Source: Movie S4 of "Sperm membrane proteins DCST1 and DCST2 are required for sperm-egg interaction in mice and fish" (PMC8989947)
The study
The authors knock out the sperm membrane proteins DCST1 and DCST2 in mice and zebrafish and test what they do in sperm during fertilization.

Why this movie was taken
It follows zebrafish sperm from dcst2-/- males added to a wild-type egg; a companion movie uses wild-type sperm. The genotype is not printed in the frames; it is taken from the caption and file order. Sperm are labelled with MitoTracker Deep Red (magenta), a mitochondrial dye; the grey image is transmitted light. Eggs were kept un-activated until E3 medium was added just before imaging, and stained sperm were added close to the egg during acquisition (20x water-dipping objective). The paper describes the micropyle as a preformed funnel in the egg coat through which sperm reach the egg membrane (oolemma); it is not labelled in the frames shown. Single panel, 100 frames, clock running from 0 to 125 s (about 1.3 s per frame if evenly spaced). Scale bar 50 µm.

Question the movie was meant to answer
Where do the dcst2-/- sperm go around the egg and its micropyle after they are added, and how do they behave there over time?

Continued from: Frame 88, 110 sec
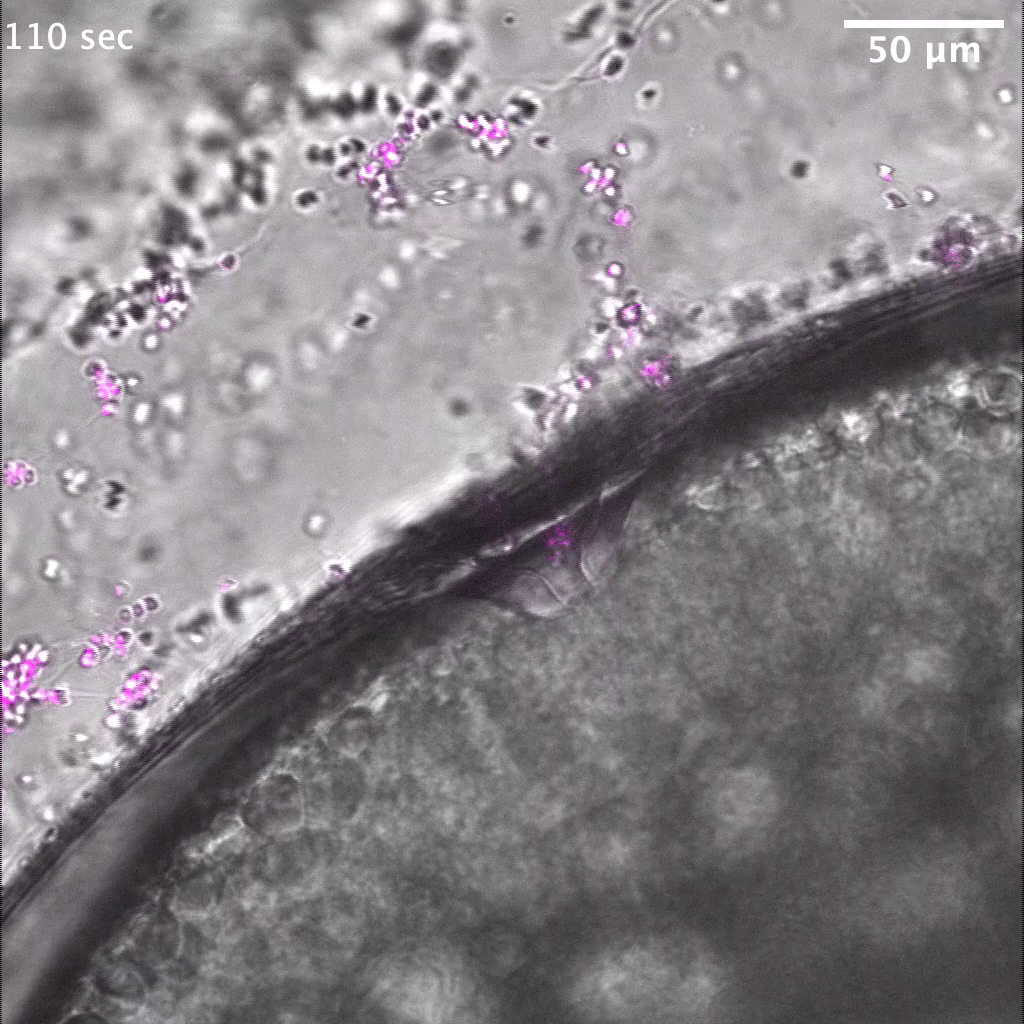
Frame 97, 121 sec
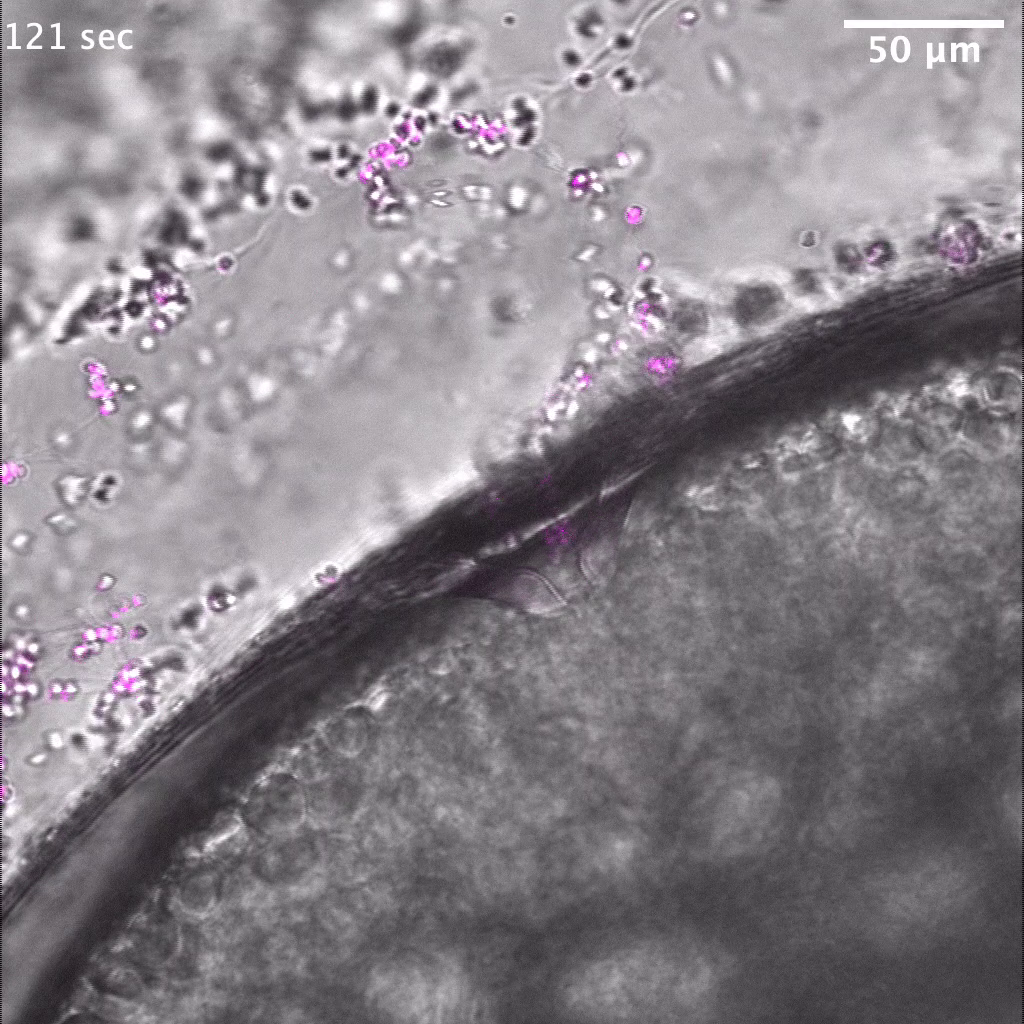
The dcst2-/- sperm stay in the micropyle, still with no visible progress toward the oolemma. Their MitoTracker-positive cluster keeps its place within about 2 µm, well over 15 µm short of the narrow end, and dims a little more while sperm stuck outside do not, and faint specks persist in the outer funnel. Sperm have now been in the funnel for more than a minute, so reaching the canal is not their limiting step; what they lack is lasting contact at its inner end. A failure to hold onto the oolemma would fit, but this view cannot show binding directly.

Outside, the sperm column above the funnel bends: its lower members shift up to about 10 µm along the chorion while its top moves slightly the other way. Fine threads are visible around it, probably flagella or mucus-like material, supporting tethering over independent swimming to the egg. Labelled sperm also settle on the coat well away from the funnel, so retention is not unique to the micropyle. Isolated sperm still change place, by swimming or flow.

Cortical vesicles persist and the chorion has not lifted, so the egg shows no visible activation.

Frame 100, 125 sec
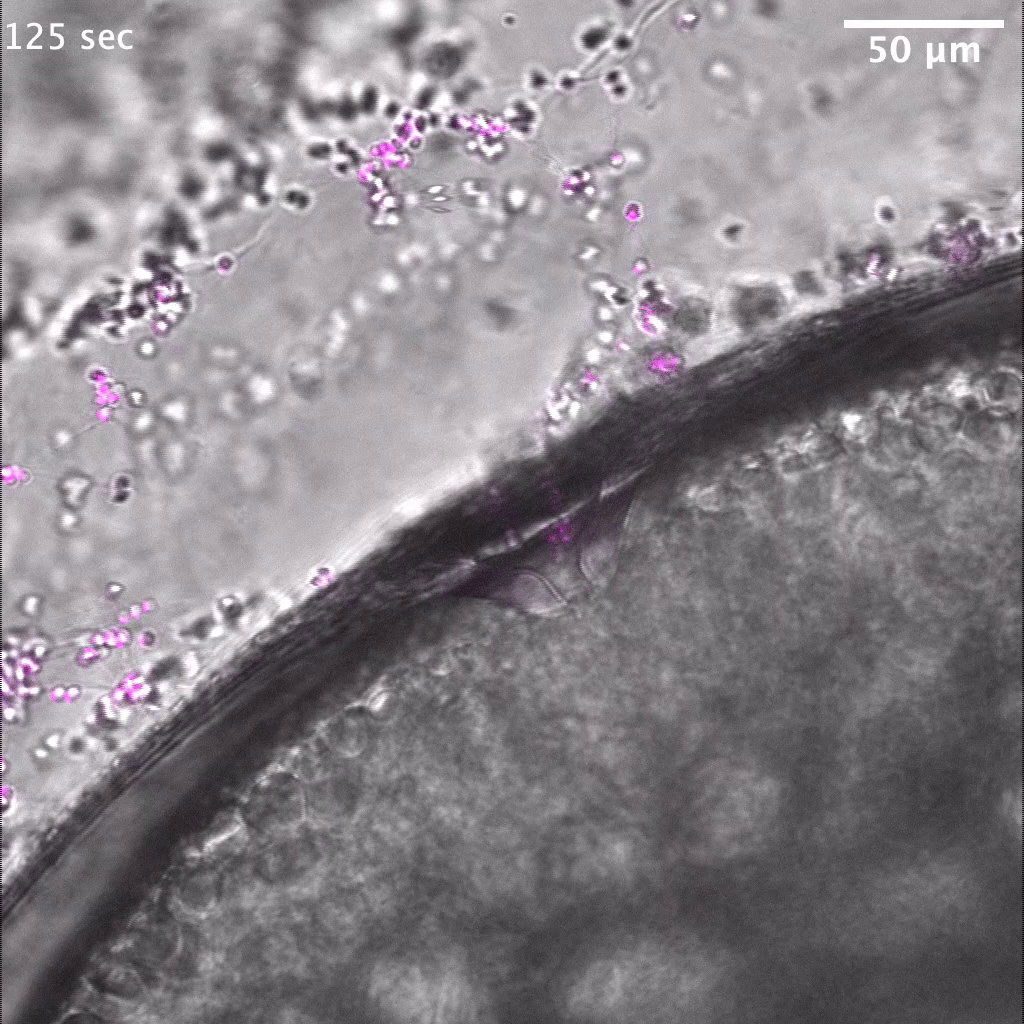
The dcst2-/- sperm end the movie still held in the micropyle, with no visible progress toward the oolemma. The dim MitoTracker-positive cluster holds its position to within about 1 µm, and faint specks remain in the outer funnel. The egg keeps its cortical vesicles and narrow gap beneath the chorion, so no clear activation is seen up to 125 seconds.

Outside, most clumped sperm stay put or shift only 1-3 µm, including those in the column above the funnel, so its earlier bending has largely slowed. Two dark sperm-sized bodies near the free clumps turn and shift together by about 5 µm, as cells stuck together would, while a few isolated ones still appear or vanish by swimming, flow or leaving focus.

These mutant sperm therefore reach and stay in the micropyle for over a minute. Taken with DCST2's known role in sperm-egg interaction, a late defect at the oolemma is likely, but this movie does not resolve binding or fusion, and sperm retention on the coat is not exclusive to the micropyle region.

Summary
A zebrafish egg is sealed in a chorion that sperm must cross through the micropyle, a preformed canal to the oolemma. From 0 to 33 s the egg waits. Its cortical vesicles, probably cortical alveoli, are in place, and the weak signal in the funnel walls predates sperm, so it comes from the coat or background.

dcst2-/- sperm appear from about 40 s and are scattered through the medium and on the chorion by 49 s. The first MitoTracker-positive sperm is near the narrow end of the funnel at 53 s. A cluster forms there by about 60 s, roughly 10 µm from the narrow end, and grows until about 74 s. It then backs outward between about 75 and 92 s, moving some 10 µm, and slips another 2-3 µm after a jolt at 104 s. From 92 s to the end it sits roughly 20-25 µm outside the narrow end, fading while sperm stuck outside do not fade. Outside, sperm clump on the coat above the funnel, on a distant strand and elsewhere. The egg shows no clear cortical release or chorion lifting; from about 30 to 80 s its surface instead creeps several micrometres toward the coat.

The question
The movie largely answers where mutant sperm go: they reach the coat (49 s), enter the micropyle (53-66 s), approach its inner end, then retreat and remain in the outer funnel to the end (92 to 125 s). Other sperm stay clumped above it or far away. DCST2 therefore is not strictly required to reach and enter the micropyle. In the companion wild-type movie, labelled sperm reach the funnel tip at about 73 s on its clock, and the cluster stays packed against the tip and grows outward from it until 187 s, with no retreat. The contrast suggests that mutant sperm arrive but do not hold, although it is one egg each. It agrees with the published finding that zebrafish dcst2 mutant sperm fail to bind the oolemma [PMC13482280]. Individual sperm cannot be followed, and binding or fusion is not resolved here.

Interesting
First, the cluster retreats as a group from the inner funnel at about 75-92 s, while the funnel walls stay in focus and hardly move. Zebrafish sperm lacking Spaca6 likewise reach the micropyle and later drift away [PMC8762341], so loss of hold at the oolemma is the likeliest reading. Waning motility or displacement by fluid or by the egg pressing toward the coat could contribute, although the egg's creep had nearly stopped as the retreat began. Fast three-dimensional tracking of sparsely labelled mutant and wild-type sperm, with a labelled oolemma, would test this.

Second, sperm stick together, to a strand and to the coat; the column above the funnel bends as a connected group by 121 s. Clumping is clear, but whether it reflects mucus, tangled flagella, guidance or the mutation is not. Sperm numbers matched to wild type, a mucus or DNA stain, and unfertilized coats with the micropyle removed would separate these.

Third, cortical vesicles largely persist to 125 s despite E3. They also persist to 187 s in the wild-type movie, so this does not depend on the mutant sperm; activation may be slow or locally delayed under these conditions. I am moderately confident, given the changing focus. Calcium imaging with longer recording, with and without sperm, would test this.

